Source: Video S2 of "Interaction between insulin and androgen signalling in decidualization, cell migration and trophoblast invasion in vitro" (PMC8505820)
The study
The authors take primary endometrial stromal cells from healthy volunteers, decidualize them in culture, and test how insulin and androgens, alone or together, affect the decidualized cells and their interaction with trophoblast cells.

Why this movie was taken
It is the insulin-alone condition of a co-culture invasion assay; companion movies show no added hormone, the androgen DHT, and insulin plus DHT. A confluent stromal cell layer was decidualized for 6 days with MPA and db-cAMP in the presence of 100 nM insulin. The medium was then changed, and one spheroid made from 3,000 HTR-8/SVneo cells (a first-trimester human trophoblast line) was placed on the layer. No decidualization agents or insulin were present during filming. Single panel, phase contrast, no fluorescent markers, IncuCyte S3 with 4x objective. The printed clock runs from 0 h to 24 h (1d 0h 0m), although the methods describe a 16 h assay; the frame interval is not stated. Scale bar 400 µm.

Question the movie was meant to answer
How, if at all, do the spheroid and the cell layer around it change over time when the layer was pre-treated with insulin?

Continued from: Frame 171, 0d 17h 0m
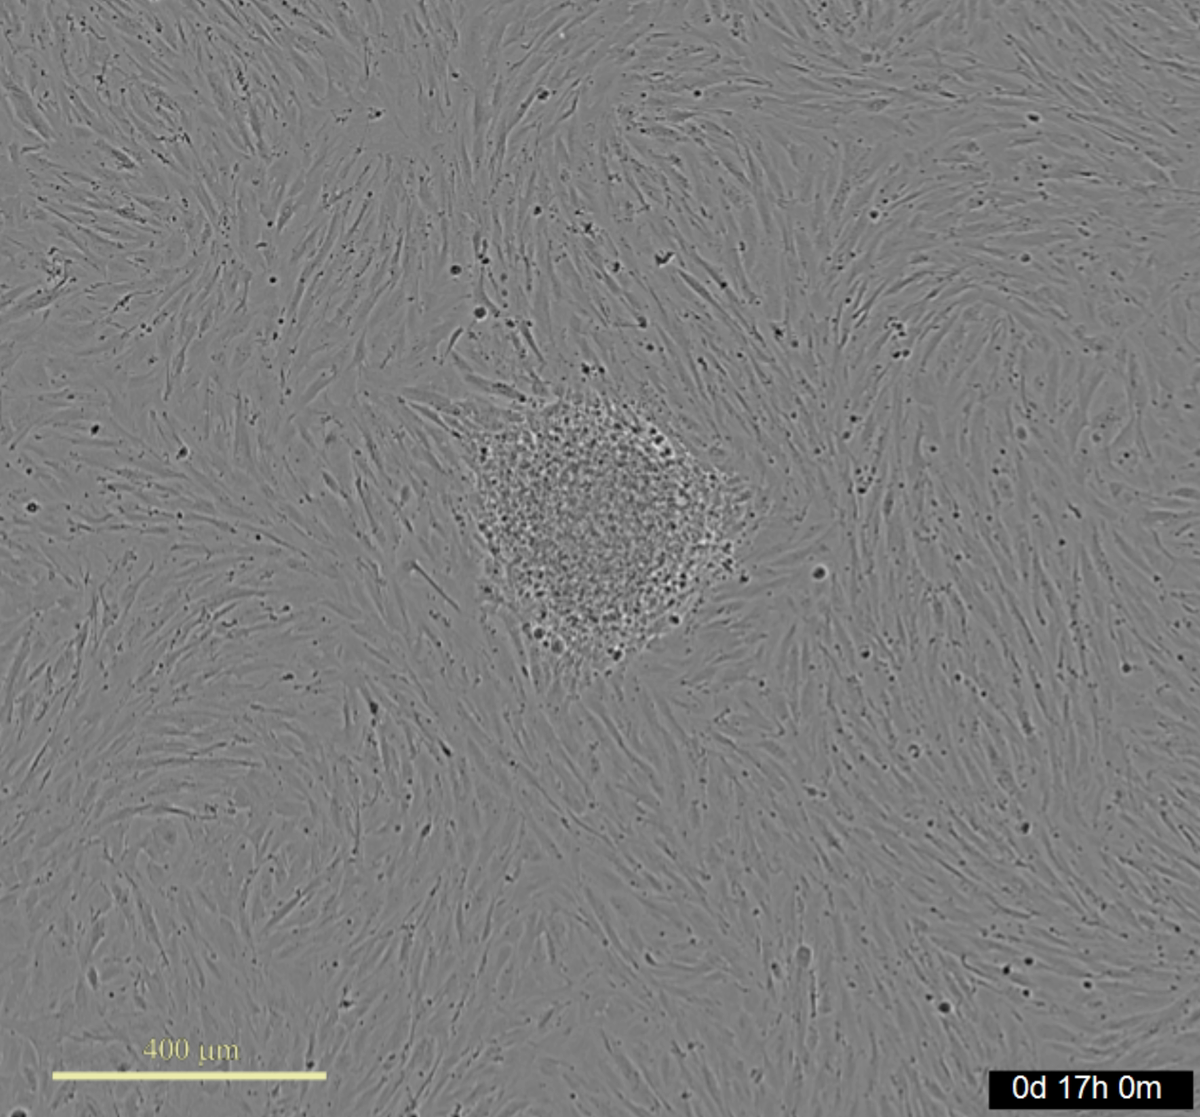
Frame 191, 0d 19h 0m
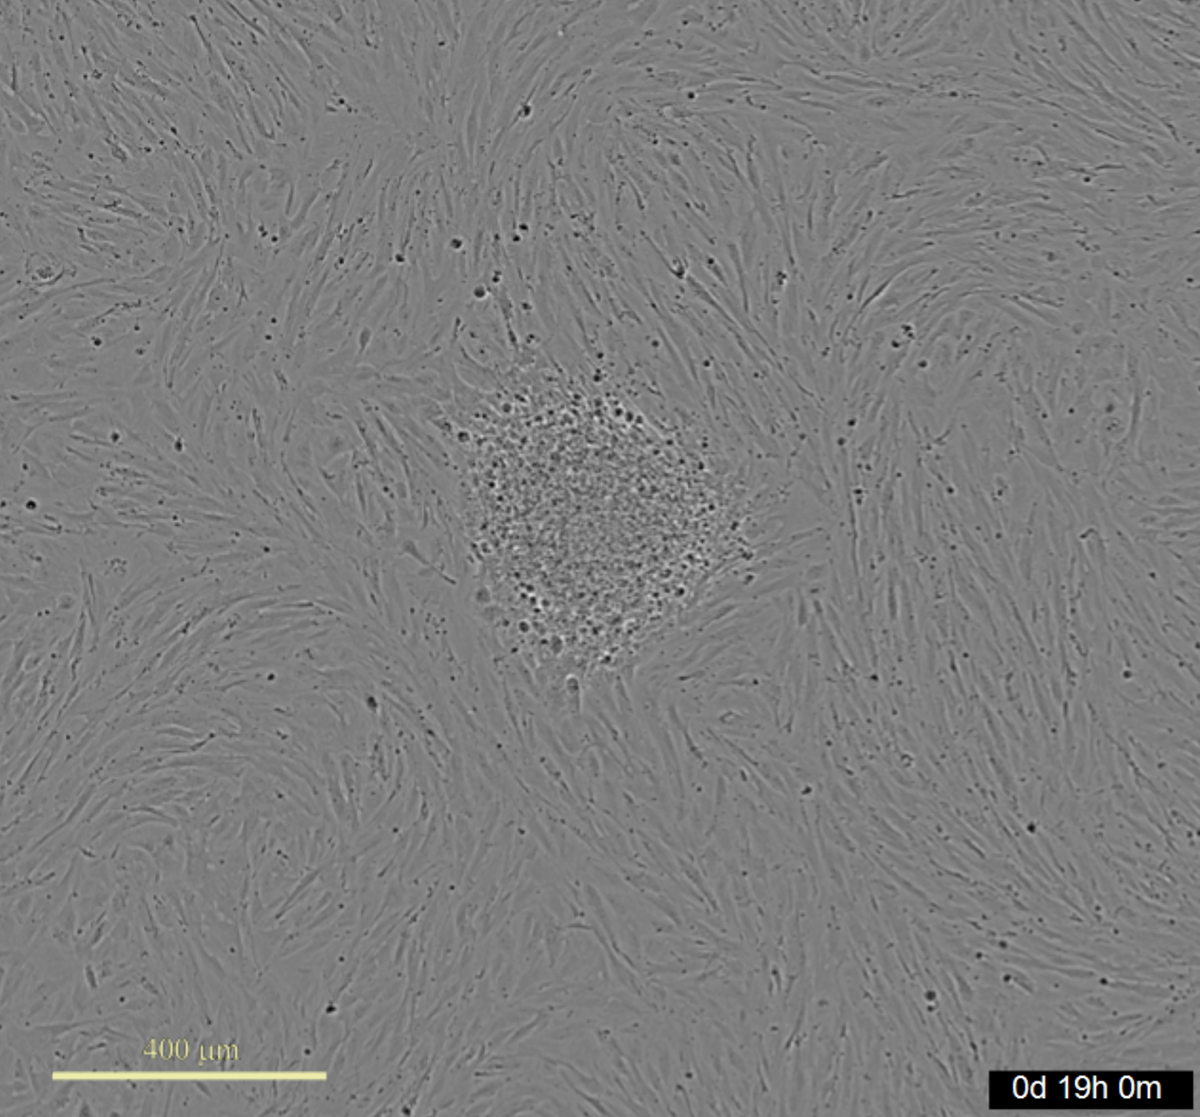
The trophoblast mass is still spreading, but slowly, and mostly by filling in its outline: its greatest width rises only slightly above the roughly 400 µm seen at 17 h. The clearest gain is at the shoulder, where granular material and dark rounded cells now fill the corner, about 20–25 µm further out. The spindle fan there thinned by 18 h and is no longer distinct. Trophoblast may have advanced over it, or its cells may have retracted or realigned, so it was not lasting long-range outgrowth.

More separate dark rounded cells stud the periphery, while the centre stays finely granular. Edge cells are probably loosening from their neighbours before the core does, though some may be dying.

Nearby, an isolated rod-like cell has shortened and broadened at the end facing away from the mass, as a crawling cell with a lamella and retracting tail might. Smooth stroma beyond the strand-side tip could be stretched thin, but no definite gap shows penetration.

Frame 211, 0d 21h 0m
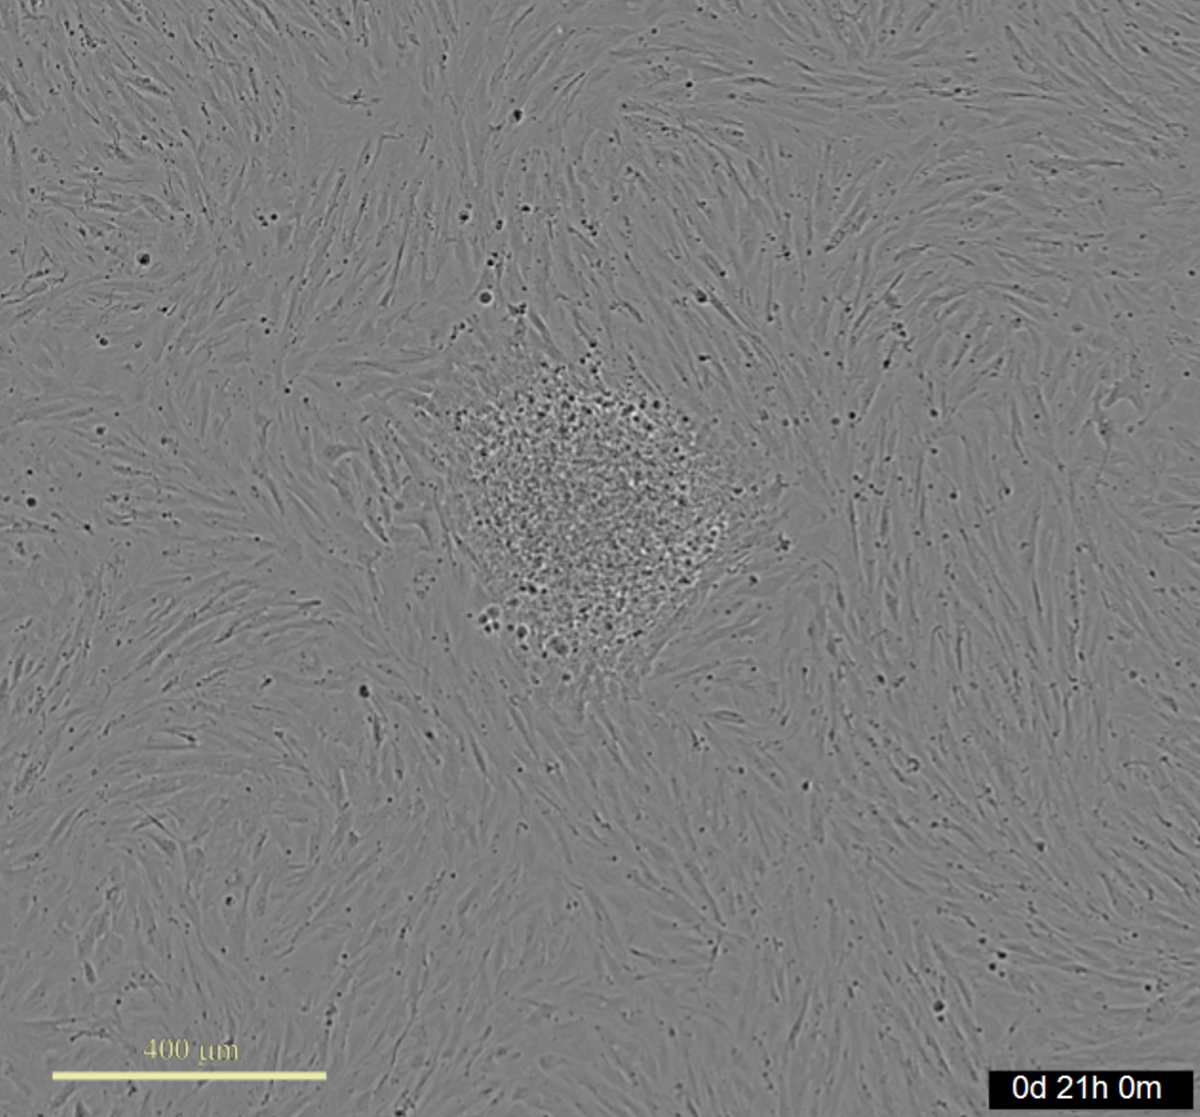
The trophoblast mass is still advancing: it has grown from about 420 to roughly 460 µm across in two hours, mostly as a thin, frayed margin spreading outward on several sides. Its rim and centre now look more alike in texture, as expected if upper cells are settling and the mound is evening out. At its lower tip, a bright rounded body disappeared by 20 h and fine frayed processes now extend into the stroma. These could be low spreading trophoblasts or stromal cells being drawn into line. Parallel fibres along the straight margin between this tip and the strand side also fit alignment by the spreading edge, though the sheet beyond the margin has hardly moved, and neither shows entry into the layer.

At the opposite lower corner, a large pale rounded cell has given way to a cluster of small dark bodies with bright halos, probably blebbing or fragmentation of a dying cell. On the strand side, a dark cluster appeared about 40–50 µm beyond the edge by 20 h and then barely moved; it may be shed cells rather than migrants.

The stroma still shows no definite gap.

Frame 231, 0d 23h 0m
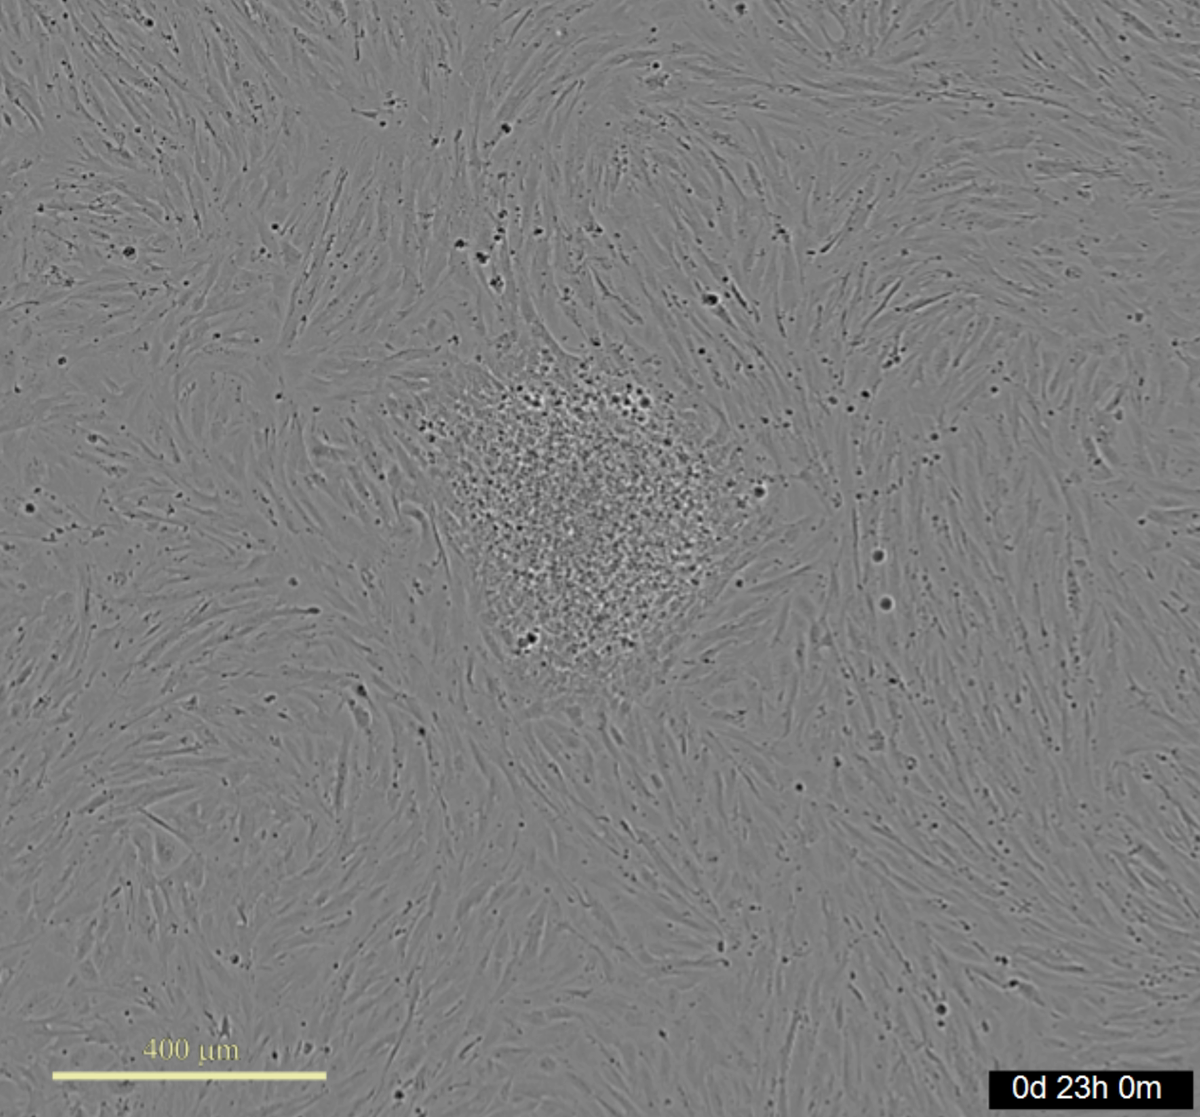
The trophoblast mass has reached a near-plateau: it stays anchored and about 460 µm across, with any widening since 21 h close to the uncertainty of its frayed edge. Its interior is more evenly granular and the brighter grains along the strand-side margin have dimmed, consistent with the mound still thinning as cells settle.

The rim loses and exchanges rounded cells. Most of the halo-edged bodies at the lower corner had gone by 22 h, leaving a smoother edge with one compact dark pair at 23 h. Dying fragments may have detached or been engulfed by neighbours, which trophoblasts can do, though neither is seen. The cluster beyond the strand side held its place at 22 h but is no longer identifiable, while loose round bodies now lie nearby; this favours shed cells over migrants.

Stromal spindles still fan from the strand side, which may reflect local realignment. The sheet shows no definite gap, so slowing could mean stromal restraint or fewer upper cells left to spread; penetration remains unproven.

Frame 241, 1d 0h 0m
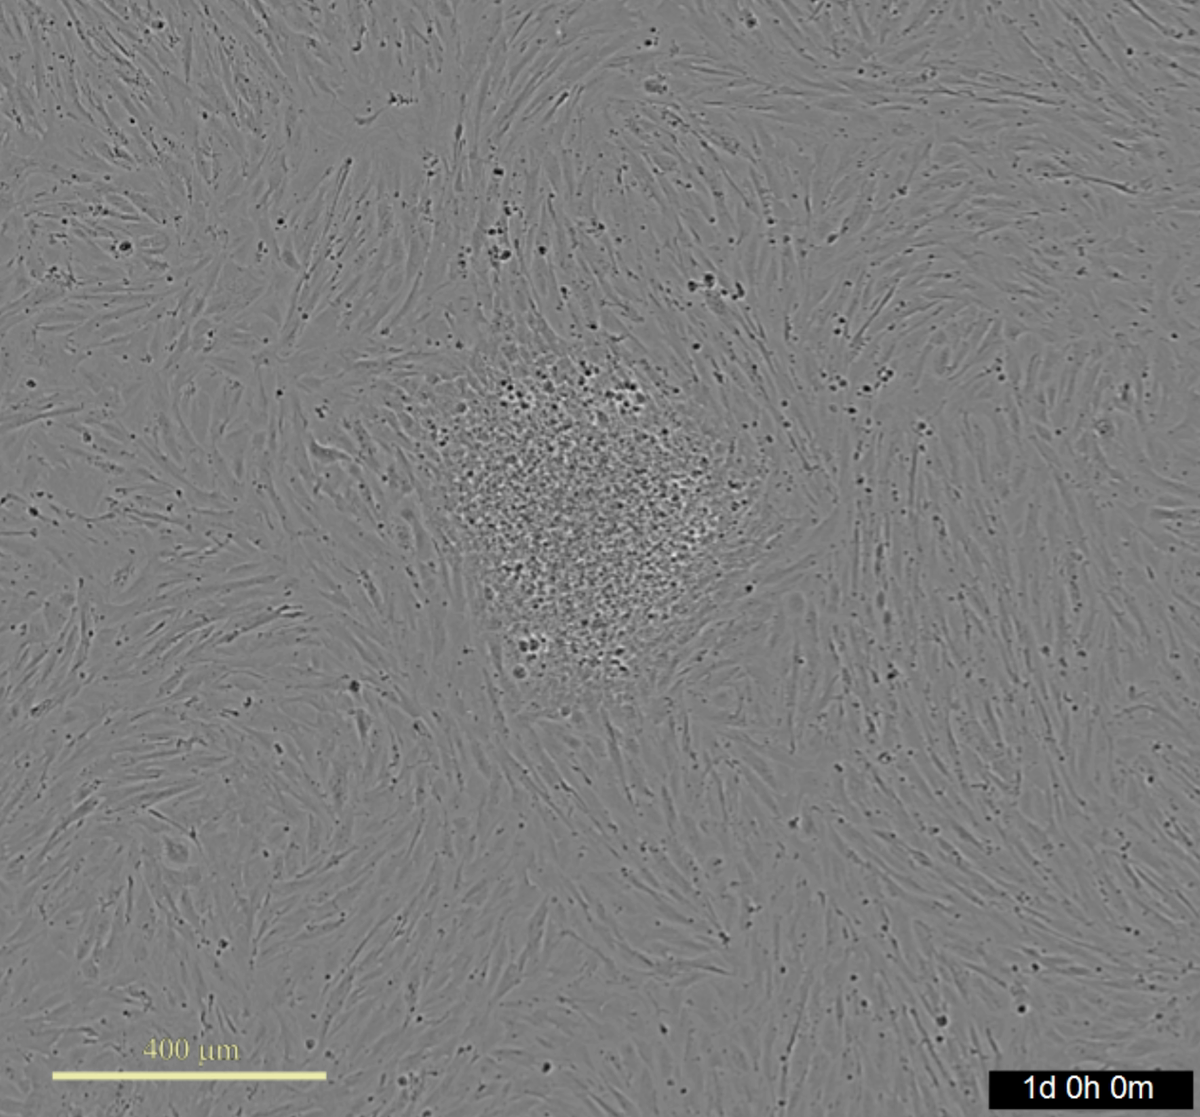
The trophoblast mass ends the movie anchored and close to its plateau, with slight local filling rather than broad advance. On the strand side, sparse granular material now reaches about 20–30 µm further, where a large rounded cell sat at 23 h. That cell may have flattened into the margin or detached. The lower corner's dark pair has become a small cluster with a pale rounded cell outside it, so rim cells keep rounding, shedding or dying. Above the strand side, one rounded body has been replaced by a chain of smaller ones, consistent with fragmentation or drifting debris; two loose bodies beyond that side have gone.

Over 24 h, the spheroid rolled for up to 3 h, gripped the insulin-pretreated stroma by about 5 h, then flattened to about twice its width, roughly four times its original area, while the surrounding sheet hardly moved. No cleared gap appeared, so the layer permitted adhesion and spreading, but penetration beneath the mound cannot be judged from above. In the companion film without insulin the spheroid went through the same steps, losing its round outline a few hours earlier and ending somewhat larger; one spheroid per condition cannot show that insulin caused the difference.

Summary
Implantation depends on trophoblast adhering to decidual stroma, loosening its own cell-cell contacts and moving over or into a layer that can yield or resist. Here, the HTR-8/SVneo spheroid began compact, about 230 µm across, and moved hundreds of micrometres per hour for up to 3 h, probably rolled or carried rather than crawling. It then stayed where it lay at 3 h, shifting only about 10 µm by 5 h, so adhesion had probably become strong enough to hold it. Its outline stayed nearly round until about 8 h. Between 9 and 12 h, rim cells began spreading from a few contact sites, giving an angular outline. From 13 to 17 h, the mass flattened into a granular mound about 400 µm wide, probably as upper cells settled onto the stroma. The margin kept advancing, to about 460 µm at 21 h, and then nearly stopped, leaving a frayed patch about 450–520 µm across, depending on axis, at 24 h. Some nearby stromal processes realigned, but the sheet stayed in place and showed no visible gap.

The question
The movie answers this partly. On insulin-pretreated stroma, the spheroid moved freely (0–3 h), anchored (3–5 h), began spreading (9–11 h), flattened (13–17 h) and had about doubled its width by 24 h. The 5, 11, 17, 21 and 24 h frames show this best. The surrounding layer kept its large-scale streams; a few tens of micrometres beyond the advancing margin it shifted on average by no more than 2–3 µm per hour, so it was neither dragged in nor pushed outward as a sheet. The response is clear for adhesion and spreading, but not for penetration: phase contrast from above cannot show whether trophoblast displaced stroma at its edge or lies on it.

The companion movies show that the sequence itself is not specific to insulin. Without added hormone, a spheroid also shifted by more than 200 µm in its first hour, then settled and spread. It lost its round outline by about 7–9 h, against 9–11 h here, and was slightly larger at 24 h. With insulin plus DHT, spreading began later still, at about 12 h. This order would fit a layer that receives trophoblast more slowly after insulin, but with one spheroid per condition it could be chance.

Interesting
First, spreading lagged arrival at the final site by about 6 h. Trophoblast may need to strengthen adhesions and loosen cohesion before crawling. The lag is fairly clear; its cause is a guess. Imaging integrins and E-cadherin, with integrin blockade, would test it.

Second, the outline became polygonal around 11–13 h, with straight to concave margins between contacts and a strand whose far end came closer to the mass, yet the stromal sheet around it showed no general inward pull. Actomyosin tension could be confined to the edge and a few contacting cells, with low to moderate confidence; uneven spreading from a few sites could give a similar outline. Differently labelled cells, traction-force imaging and myosin inhibition confined to one cell type would separate them.

Third, the margin advanced steadily while the stroma just beyond it hardly moved, and stopped after about 21 h while rounded bodies came and went at the rim. Trophoblast probably spread over the sheet rather than shoving it aside. Stromal restraint, exhaustion of upper cells or trophoblast death could each contribute to the stop; I am confident of the plateau, not the cause. Confocal height measurements, caspase reporters and spheroids of different sizes, with and without stroma, would distinguish these.

